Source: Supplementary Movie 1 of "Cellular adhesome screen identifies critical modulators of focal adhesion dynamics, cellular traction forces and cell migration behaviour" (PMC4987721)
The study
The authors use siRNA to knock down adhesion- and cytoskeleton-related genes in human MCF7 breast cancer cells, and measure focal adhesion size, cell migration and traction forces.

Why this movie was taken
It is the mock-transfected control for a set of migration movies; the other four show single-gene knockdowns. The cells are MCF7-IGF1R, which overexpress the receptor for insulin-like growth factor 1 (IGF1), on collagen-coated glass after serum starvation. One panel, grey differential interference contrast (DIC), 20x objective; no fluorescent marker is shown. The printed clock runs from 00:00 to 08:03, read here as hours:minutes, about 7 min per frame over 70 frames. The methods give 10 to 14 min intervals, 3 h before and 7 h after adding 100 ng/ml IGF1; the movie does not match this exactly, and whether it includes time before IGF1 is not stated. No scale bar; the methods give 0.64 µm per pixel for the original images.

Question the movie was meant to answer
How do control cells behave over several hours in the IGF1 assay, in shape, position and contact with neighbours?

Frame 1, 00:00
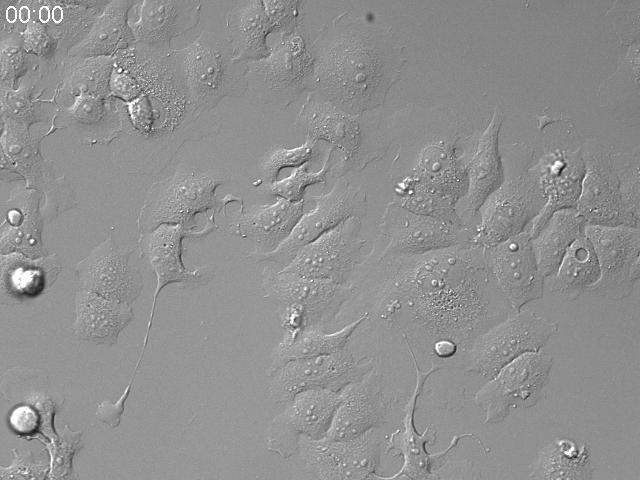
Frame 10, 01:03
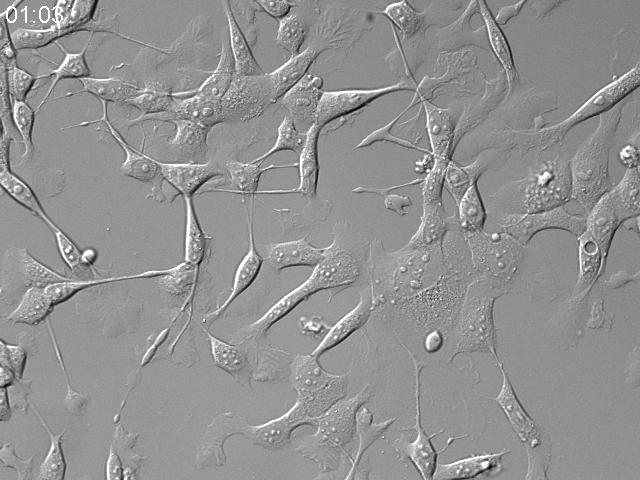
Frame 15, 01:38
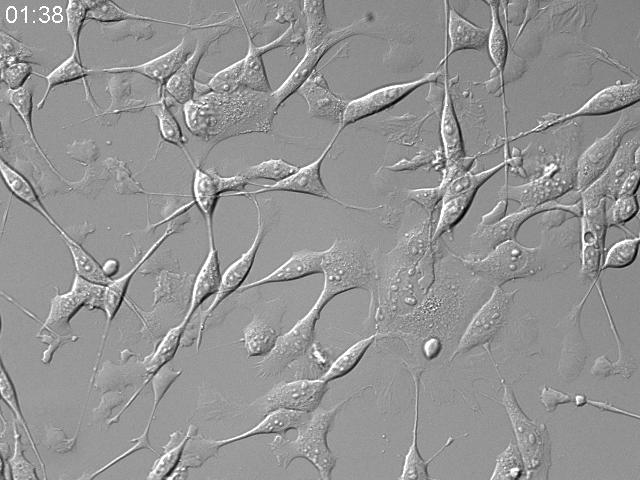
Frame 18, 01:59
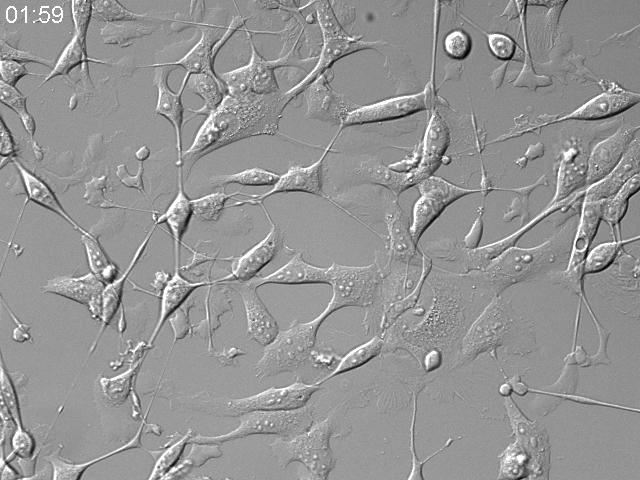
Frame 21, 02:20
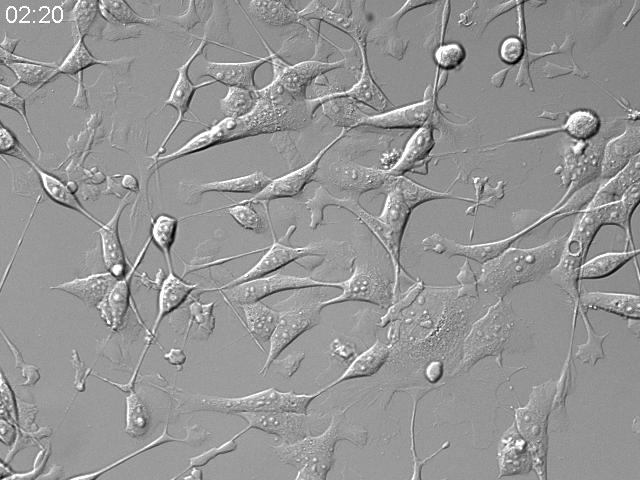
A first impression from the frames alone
Staggered conversion of spread islands into a strand network, starting at the sparse side. Seen: cells are flat at 00:00 and little changed at 00:07. By 00:21 the left and central cells are angular, while the right side still has broad flat cells at 00:49 and narrows near 01:03. Known: IGF1 receptor activation in IGF1R-overexpressing breast epithelial cells has been linked to actin and adhesion disassembly and cell separation; medium or temperature changes can also cause retraction. Inference: a simple field-wide stimulus should start everywhere together, so the delay suggests that local cell density, junctions or mechanical load set the time of yielding, or that tension passes from cell to cell. The control therefore contains a large transient that could dominate shape or migration scores.

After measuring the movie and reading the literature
Cells pull in island by island
In this one control field, flat breast cancer cells pulled in and separated over about an hour, apparently after the growth factor IGF1 was added, with groups on the left generally starting before groups on the right and distance from open space playing at most a modest, uncertain part.

Three limits come first. There is no vehicle movie, no marked IGF1 addition and no second mock field, so the trigger and the cause of the stagger are untested. All counts of onset come from 44 cells in one field, scored by one reader.

The first hour of this control is a real and large event. Broad thin cells draw in, leave lamella remnants and stay joined by strands. Strong-edge area rises 3.3-fold, half-way at about 00:42, without matching drift or brightness change. Three of four knockdown movies show an early rise of 1.5 to 1.8-fold; TPM1 hardly changes. The authors say IGF1 scatters these cells and that mock cells respond rapidly; their mock pillar cell changes shape from the first frames. That this movie's clock starts at IGF1 is inference.

The stagger is also real. First retraction has a median of 00:21, and 33 of 44 cells start by 00:28, but left cells (14 of 14) start at frames 2-4 while right cells range from 3 to beyond 14. Onset follows x with rho 0.71 (bootstrap 0.28 to 0.76), and stays at 0.62 or more when any cell group is dropped. It is an order between groups, not a smooth gradient: within groups x predicts nothing (r 0.05). An automated score agrees at its lowest threshold and fades to non-significance at its highest.

The reader's density explanation is weakened but not refuted. Distance to a free edge correlates with onset (0.40 to 0.54), and after position is removed it is 0.19 with one mask and 0.27 to 0.38 with stricter ones, two of four reaching p<0.05 uncorrected. Position survives every version (0.53 to 0.56). The two deepest cells are late, yet the crowded upper-left patch is early, five cells facing the same gap start anywhere from frame 4 to 8, and none of the four other movies shows a denser-later rule. Cell-to-cell relay has no positive support: neighbours are no more alike than chance after position is removed, though power is low.

The paper reports scattering and pooled speeds (Fig. 4, S3, S4), not onset order. MCF7 scattering by heregulin, long-range forces under HGF and edge-dependent ligand response are known. What is left is a between-group order of retraction in one field, of unknown cause. That the transient biases speed or shape scores is plausible but unmeasured. Several fields at known distance from the injection, with a tracer and a vehicle control, would decide it.

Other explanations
(1) Edge distance or density sets onset (reader). For: raw edge rho 0.40-0.54, cover 0.31-0.46, partial edge 0.19-0.38 by mask; two deepest cells late (frames 8 and 15); at x>=380, <=1 neighbour 4,4,5,7 vs >=3 neighbours 4,4,5,7,7,7,8,13. Against: at x>=270, n=29, edge rho 0.14 and cover -0.01 with the first mask (not repeated with the stricter masks); partial edge falls to 0.02-0.28 depending on which group is dropped; 0 of 4 other movies. As main timer 0.2; as a modest contributor 0.45. (2) Tension passed between cells: a travelling wave would also give positional order; raw Moran's I 0.52, but 0.02 (p=0.36) after x and y, and (565,460), isolated, starts at frame 4. Low power; 0.1. (3) Group-to-group or cell-to-cell differences in responsiveness, size or debris load: fits order between but not within groups, and the latest cell is large and granular at (440,280); untested, 0.4. (4) Handling, temperature or medium change without IGF1: no vehicle movie; 0.15. The near-flat TPM1 movie speaks against it, but those cells may be unable to retract. (5) Focus or brightness artefact: unlikely.

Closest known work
Nearest: PMC4987721 (source, opened) states IGF1 scattering in these cells; left over is only the staggered, between-group order in one field. PMC3538754 (opened, passages): MCF7 scattering by heregulin, imaged every 10 min, dissociation from about 8 h; same cell type and kind of event, slower, no per-cell order in the passages read. PMC10912784 (opened, passages): colony-edge cells respond more to apical interferon because of basolateral receptors; a precedent for the edge rule, other ligand and readout. PMC5379206 (opened, passages): HGF on MDCK islands, forces transmitted over many cells; no retraction onset per cell in the passages read. Older IGF1R cell-separation work is recalled, not found in the searches.

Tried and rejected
Drift, focus, brightness. Tile onset vs local cover, rho 0.06, p=0.64. Neighbour number. Residual neighbour autocorrelation. My own first conclusion that edge distance drops out after position: not robust to mask choice. My own smooth-gradient reading: no within-group trend. Automated onset: direction kept, significance lost at threshold 16.

